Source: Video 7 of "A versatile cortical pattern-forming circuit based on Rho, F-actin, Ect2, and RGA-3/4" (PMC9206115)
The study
The authors examine RGA-3/4, a Rho GAP (a protein that promotes GTP hydrolysis by the small GTPase Rho), at the cell cortex of frog and starfish eggs and embryos. They image where it is found and test what changing its level does to cortical behaviour, with experiments and modelling.

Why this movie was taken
It is part of the description of RGA-3/4 localization in early Xenopus laevis embryos, in a cell filmed around cytokinesis. The embryo expresses RGA-3/4 R80E-3xGFP, a GAP-dead point mutant fused to three copies of GFP, used because it can be expressed at higher levels than the wild-type protein. It is the only marker named; the purple-to-yellow colours appear to show its intensity (yellow-white brightest), though the caption gives no colour key. Single panel, confocal time-lapse, 4 s per frame; printed clock in min:s, 00:00 to about 16:20. The clock does not match the times quoted for the corresponding figure. Scale bar 25 µm.

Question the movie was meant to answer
Where is the tagged RGA-3/4 in the cell, and how does its distribution change over time around division?

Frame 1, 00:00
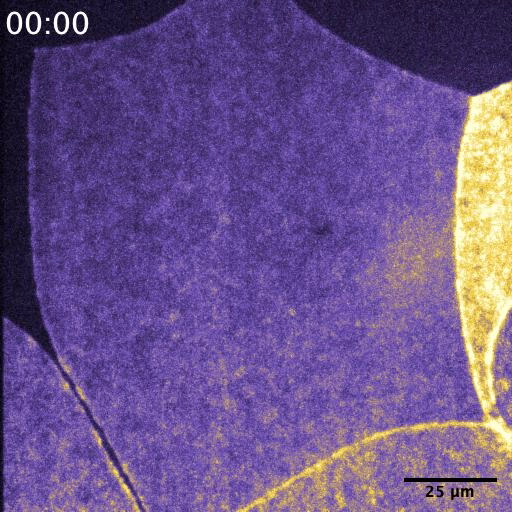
The large central cell is a blastomere of an early frog embryo, wider than 100 µm, bordered by sister blastomeres. Beneath its plasma membrane lies the cortex, an actomyosin layer controlled by Rho. From other work, the GEF Ect2 activates Rho, which drives actin assembly and myosin contraction. RGA-3/4 is recruited with cortical F-actin and switches Rho off again, a delayed negative feedback that can produce travelling waves of Rho and actin. At division, spindle signals concentrate active Rho at the equator, where the furrow forms. The R80E mutant cannot stimulate GTP hydrolysis, so it should report where RGA-3/4 goes while adding little GAP activity of its own. The movie asks whether that place changes as the cell divides.

At this moment the central cell shows no furrow and no equatorial band. Its RGA-3/4 is low and finely mottled, with scattered small brighter patches and a weak edge, so the protein is not yet strongly organized. One diffuse enrichment lies beside the right-hand neighbour; it could be a local cortical patch or signal from deeper structures. That neighbour is far brighter and coarsely patchy, probably because it inherited more of the expressed probe, although a different cell-cycle state could contribute. RGA-3/4 also lines several cell–cell borders.

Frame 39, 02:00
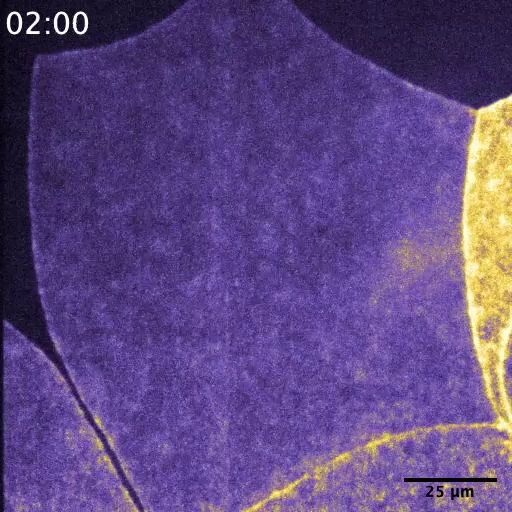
The cell has still not organized its cortex for division: no equatorial band of RGA-3/4 forms and the margin does not ingress. The scattered cortical patches fade and leave a finer mottle, but the whole cortex dims by a similar fraction, roughly 15–25%, and the neighbours dim by about 12–23%. Such general dimming is better explained by bleaching or a focus change than by this cell's cortex becoming quieter, so it says little about local Rho or actin activity.

The diffuse enrichment beside the bright neighbour stays in place and shrinks to a narrower streak reaching toward that border. A travelling Rho–actin wave should have moved across the cortex in two minutes, so this is probably not one. Its soft edges favour signal from deeper cytoplasm or from the bright neighbour beneath, although an early, one-sided cortical zone remains possible.

The shared border with that neighbour shifts outward by about 2 µm and the upper corners drop by 2–5 µm, so the blastomeres are slowly changing shape or the embryo is drifting.

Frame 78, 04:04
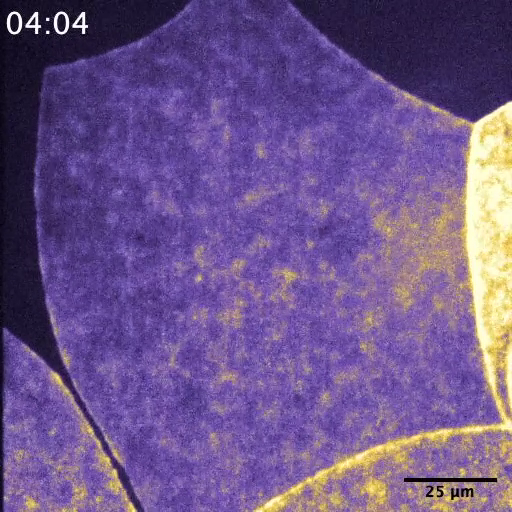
The cell's cortex suddenly gains RGA-3/4: patches a few micrometres across appear at the cell's centre from about 02:28 and are densest and brightest near 03:04. The rise spreads outward at roughly 1 µm/s, reaching half its height about 45 µm from the centre by 03:12; by 04:04 the central patches are weaker and more scattered. In other frog embryos from this study, RGA-3/4 sits in interphase nuclei and floods the cortex from that side when the nuclear envelope breaks down. Release from a nucleus beneath the centre, with entry into mitosis, is therefore the most likely cause here, although neither nucleus nor DNA is labelled. Local Rho-driven actin assembly probably shapes the patches; frog embryo cortices are known to make such waves through most of the cell cycle (PMC10918254). A domed cortex rising into focus would also show its centre first, but the cell's outline barely widens.

The neighbours brighten too, the lower-left one mostly after 03:40, as expected if blastomeres enter mitosis nearly together. The diffuse zone beside the bright neighbour broadens and becomes patchier. It persists through the rise, so it is probably not this cell's own nucleus. The upper-left corner and left margin draw inward by 2–3 µm, probably through rounding or drift, but no equatorial band or furrow is visible.

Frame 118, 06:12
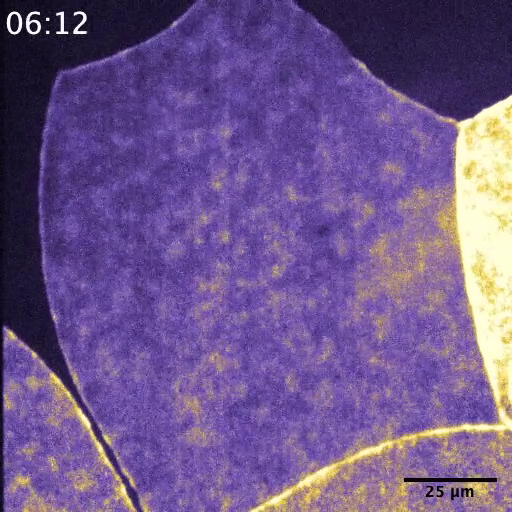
The cell stays in a patchy, unpolarized state: RGA-3/4 patches a few micrometres across brighten and fade across the centre without merging into an equatorial band. The pattern loses about half its resemblance to itself in roughly half a minute, and almost none of the arrangement seen at 04:04 remains by 06:12. This turnover fits local bouts of Rho-driven actin assembly that recruit RGA-3/4 and then subside, although Rho and actin are not imaged. The overall level now holds steady from the centre to the upper-left cortex, so the outward filling of the cortex is over and only the local pattern keeps changing.

The bright neighbour gains RGA-3/4 until its surface is nearly saturated between dark gaps, so it may be in a different cortical phase or bulging further into focus. The diffuse zone beside it persists, still of uncertain origin.

Both upper corners of the central cell have moved inward by about 4 µm, the left one mostly after 05:52. This opposing movement argues against simple drift and suggests rounding or rising cortical tension, but no furrow has formed.

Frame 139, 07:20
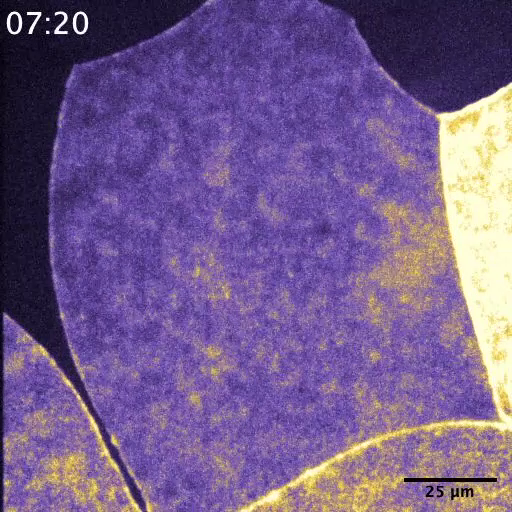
The cell's shape change is speeding up, while its cortical RGA-3/4 stays patchy and unpolarized. In 68 s the upper-left corner moves inward by about 4 µm and the junction with the bright neighbour by about 6 µm, as far as or further than in the preceding two minutes. The cell narrows by only 3–4% at mid-height, so the change is greatest at its upper end, while its upper-right shoulder, angular from 06:24, bulges outward. The lower border barely moves, so this is deformation rather than drift. Cytoplasm pushed toward a less constrained margin by cortical tension would fit, as would pulling, rounding or a change of height by the neighbours. RGA-3/4 does not concentrate at the retreating corners, so they do not look like furrow tips.

Several central patches fade, while between the diffuse zone and the upper-right margin RGA-3/4 patches join into a short, loose streak from about 06:48 that persists to 07:20. This is probably local cortical actin assembly; it is too short and isolated to call an equatorial zone. The diffuse zone itself persists unresolved.

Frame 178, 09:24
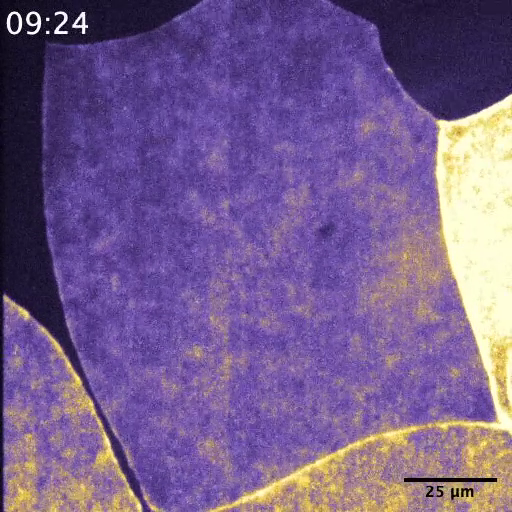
The cell's upper end reshapes while RGA-3/4 patches even out over its cortex. The upper-left corner moves back outward by about 9 µm, fastest between 07:40 and 08:44, then slows, and the upper-right shoulder extends about 6 µm. The junction with the bright neighbour and most of the lower border barely move, so this is not drift. At mid-height the cell does not re-expand; it stays about 108 µm wide, having narrowed by another 1–2 µm. The retreat of the upper-left corner was therefore temporary, but the cell as a whole has not relaxed. Local changes in cortical tension could produce this, but so could pulling or rounding by adjoining cells; the sharp corner and concave borders suggest that unlabelled blastomeres occupy the dark regions.

RGA-3/4 patches still come and go but become fainter and finer, and the loose streak near the upper-right margin disperses by about 08:24. The average level over the centre hardly changes, so the protein is spread more evenly rather than lost from the cortex. Weaker local bouts of Rho-driven actin assembly would fit, although slight defocus could also blur the patches. The diffuse zone dims slightly. By 09:24 a few patches align faintly across the centre, but this is too weak to call an equatorial band, and no furrow opens.

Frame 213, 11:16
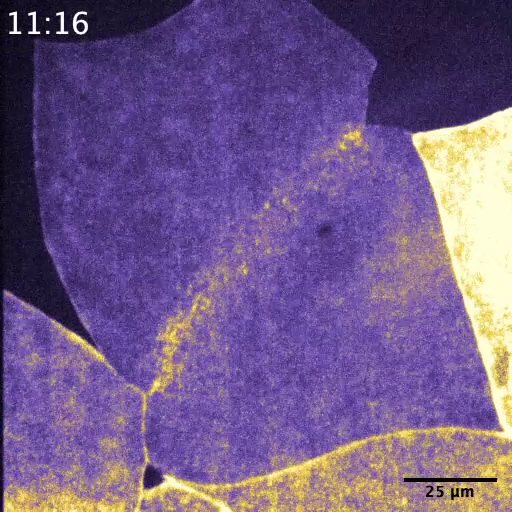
The cell has entered cytokinesis: its cortex switches from scattered patches to a single equatorial zone of RGA-3/4. A broad, faint band appears at the cell's centre by 09:36 and is clear by 09:44, then lengthens toward both margins by 10:24, as expected if spindle signals focus Rho activity and F-actin there. RGA-3/4 patches elsewhere fade. The band is brightest near 10:28, then narrows and becomes coarsely stranded by 10:56, probably as contraction gathers actin. The margin begins to bend at both ends around 10:32, the upper-right end slightly ahead, and both notches are clear by 10:52; by 11:16 each side has ingressed by roughly 10 µm. The lower-left neighbour seals against the furrow tip and follows it, so contact probably pulls it along. Its own RGA-3/4 brightens briefly at this contact, perhaps a local cortical response to the pull.

By 11:16 RGA-3/4 weakens along the middle but stays bright near the furrow tips, perhaps because the central cortex is folding below focus or its actin is dispersing. The GAP-dead protein needs no catalytic activity of its own to localize here, though endogenous RGA-3/4 is presumably present. The diffuse zone lies outside this band, so it was not an equatorial precursor.

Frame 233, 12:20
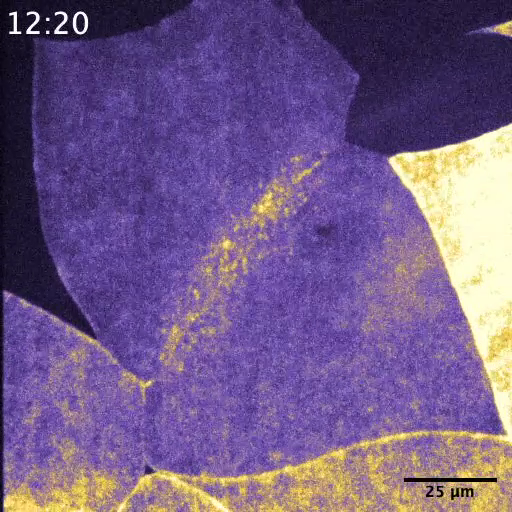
Cytokinesis continues as the strongest RGA-3/4 recruitment shifts from the furrow ends to the middle of the equator. The bright patch at the upper-right end fades by 11:40, and a thin line replaces it by 11:48, probably where the cortex has folded and the daughter surfaces meet. From 12:00 RGA-3/4 brightens in coarse clusters along the central band, whose bright part shortens from about 90 to 70 µm. Continuing Rho-driven actin assembly, further gathered by contraction, would explain this, although a change in focus could contribute. The recovery argues against lasting loss of central actin, which I suggested at 11:16.

The upper-right notch moves inward by another 7–8 µm, but the lower-left end moves only about 3 µm. The bright neighbour's corner and the adjacent shoulder move with the notch, so contraction probably pulls attached cells as well as deepening the furrow. The intercellular gap below the lower-left end nearly closes. RGA-3/4 remains low over both future daughters, outside the unresolved diffuse zone.

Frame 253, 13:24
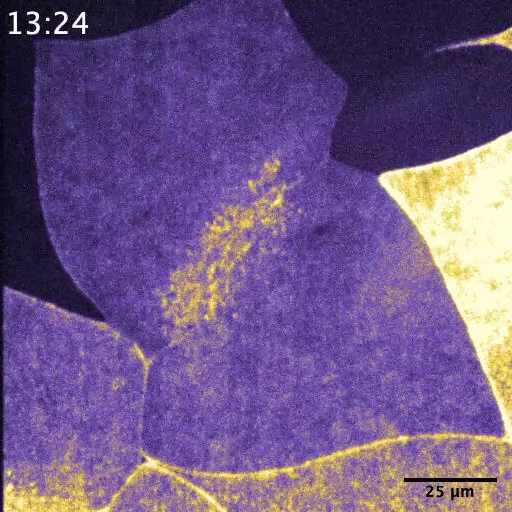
The cell keeps constricting, and the equatorial zone of RGA-3/4 becomes shorter and broader. Its bright part falls from about 70 to 60 µm in length while widening from roughly 11 to 17 µm, most clearly in the lower-left half, where RGA-3/4 forms several coarse, shifting strands. Inward compaction of the cortex could pile actin and RGA-3/4 sideways. Renewed local Rho-driven assembly at the band's edges is also plausible, and flattening of a sloping furrow into focus could add apparent width.

Both furrow tips now advance by about 6 µm, so the lower-left end has caught up in speed. At the upper right, the band retreats faster than the tip, leaving a stretch of low RGA-3/4 between them. Cortical disassembly behind the contracting zone or folding out of focus could explain it. The attached shoulder and bright neighbour's corner still follow, and the gap below the lower-left end closes. The diffuse zone fades separately; division remains incomplete.

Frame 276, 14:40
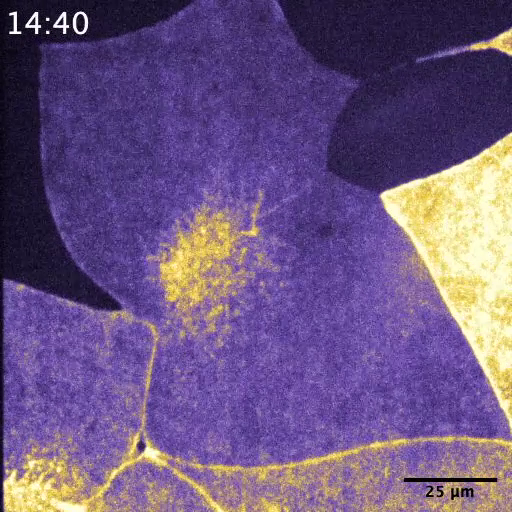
The cell's furrow keeps closing, but its two ends behave differently. The lower-left end moves inward by about 7 µm and the upper-right notch by only 3–4 µm, while a new boundary forms behind that notch and the equatorial RGA-3/4 zone compacts into a dense, rounded patch nearer the lower-left end. Its bright part shortens from about 55 to 35 µm and broadens to 20–25 µm, developing finely spiky edges. This fits inward cortical flow piling up actin with continuing Rho-driven assembly, although a changing furrow slope could add apparent width.

From 13:36 a thin line joins the upper-right notch to the retreating patch. It is probably the boundary between apposed daughter surfaces, which favours infolding over simple cortical disassembly for the low-signal stretch noted at 13:24. RGA-3/4 is weak along it, so strong recruitment follows the active zone rather than all new cell boundary. A roughly 10 µm bright strand persists where they meet, perhaps an actin-rich fold.

The lower-left neighbour's corner moves with the furrow end, and the shoulder sharpens outward, consistent with forces shared across contacts. That neighbour also gathers a dense, spiky-edged RGA-3/4 zone at the border of the view, probably its own division zone, so the spiky form may be common to compacting furrows. Division is still incomplete.

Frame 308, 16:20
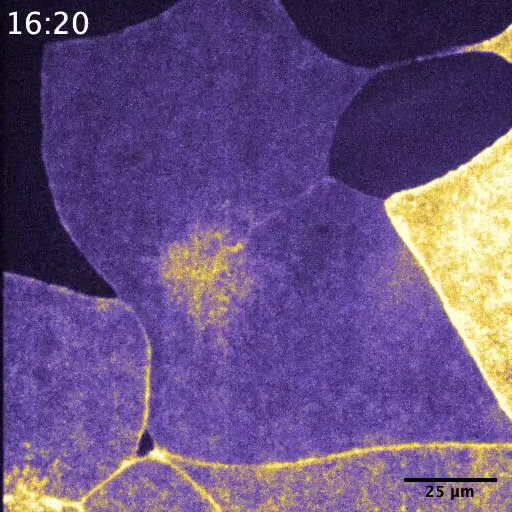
The cell's furrow enters a slower phase: equatorial RGA-3/4 recruitment weakens before division is visibly complete. The patch stays dense until about 15:28; by 15:24 its centre of brightness has moved about 6 µm and then it moves part of the way back, as recurring bouts of Rho-driven assembly within the zone might do. It then dims and loosens while remaining roughly 25 µm wide. Falling Rho activity and actin disassembly in the mostly compacted zone would explain this; descent below focus could contribute, as could bleaching, since the surrounding cortex and the bright neighbour dim slightly too.

The thin line becomes traceable from the upper-right notch to the patch, strengthening its reading as apposed daughter surfaces. It carries little RGA-3/4, and the bright strand fades to a remnant. The notch now moves only about 1 µm, while the lower-left neighbour's kinked corner relaxes into a smooth curve, suggesting less inward pull. The shoulder advances about 8 µm and meets a thin labelled process running between two unlabelled cells, probably a neighbour's edge making a new contact.

No boundary crosses the patch to the lower-left border in this plane, so the movie ends before visible separation. RGA-3/4 has gone from scattered patches to an equatorial band, then a compact, weakening zone.

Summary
Active Rho drives actin assembly and contraction; from other work, RGA-3/4 is recruited with cortical F-actin and inactivates Rho. The GAP-dead probe reports RGA-3/4 location, not Rho activity. Early on, the blastomere's cortex was finely mottled and unpolarized. From about 02:28, RGA-3/4 rose at the cell's centre and spread outward at roughly 1 µm/s, probably released from the nucleus as its envelope broke down. It formed patches a few micrometres across that turned over within about a minute. A faint equatorial band appeared at 09:36, about seven minutes after the rise, and lengthened toward both margins. These bent from 10:32 and were clearly notched by 10:52, while patches elsewhere faded. Rho activation by spindle signals, followed by actin assembly, would explain this focusing. The band narrowed, brightened again from 12:00, then shortened from about 90 to 35 µm while broadening, as expected if contraction compacts the cortex. Behind its upper-right end, the probable boundary between daughters carried little RGA-3/4. After 15:28 the zone weakened, and by 16:20 separation was not visibly complete.

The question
The movie answers this partly. Tagged RGA-3/4 reaches the cortex in a sudden, centre-first rise (04:04) and lies in transient patches across it before division (06:12). It then concentrates at the equator from 09:36, about a minute before the margin visibly bends, and stays in the constricting zone (11:16, 13:24) while remaining low over both future daughters. It compacts and fades by 16:20. Cell borders carry it too, most strongly between neighbours. The relocation during division is clear. The movie cannot show the nucleus, whether RGA-3/4 follows Rho, actin or both, whether the patches belong to propagating waves, or how depth and cytoplasm contribute. Because the probe is an overexpressed mutant, wild-type localization is inferred, although wild-type RGA-3/4 in the study's other frog embryos also appears on the cortex before division and then forms an equatorial band.

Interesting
1. RGA-3/4 arrives from the cell's centre outward, faster than local patches would be expected to spread by themselves (04:04). Release from the nucleus at envelope breakdown would explain this and would give the cortex its Rho inhibitor minutes before the furrow needs it. The centre-first spread is clear, its nuclear source likely but unseen here. A DNA or nuclear-import marker, or a mutant lacking nuclear import, would test it.

2. The furrow's two ends behave differently: from 13:36 a boundary forms behind the upper-right notch, while the lower-left margin moves further inward and the RGA-3/4 zone ends up nearer that side. An off-centre spindle or unequal neighbour attachment could cause this. The asymmetry is clear in this plane, its cause unknown. Volumetric imaging with microtubules, plus ablation of neighbour contacts, would help.

3. Late RGA-3/4 forms a spiky, strand-like mesh while the new boundary stays dim, and the lower-left neighbour makes a similar mesh (14:40). The mesh may be bundled or folded actin, with Rho activity low on the apposed surfaces. Confidence is moderate, since folding below focus could also dim the boundary. Imaging Rho, F-actin and a membrane marker together in z-stacks would test it.

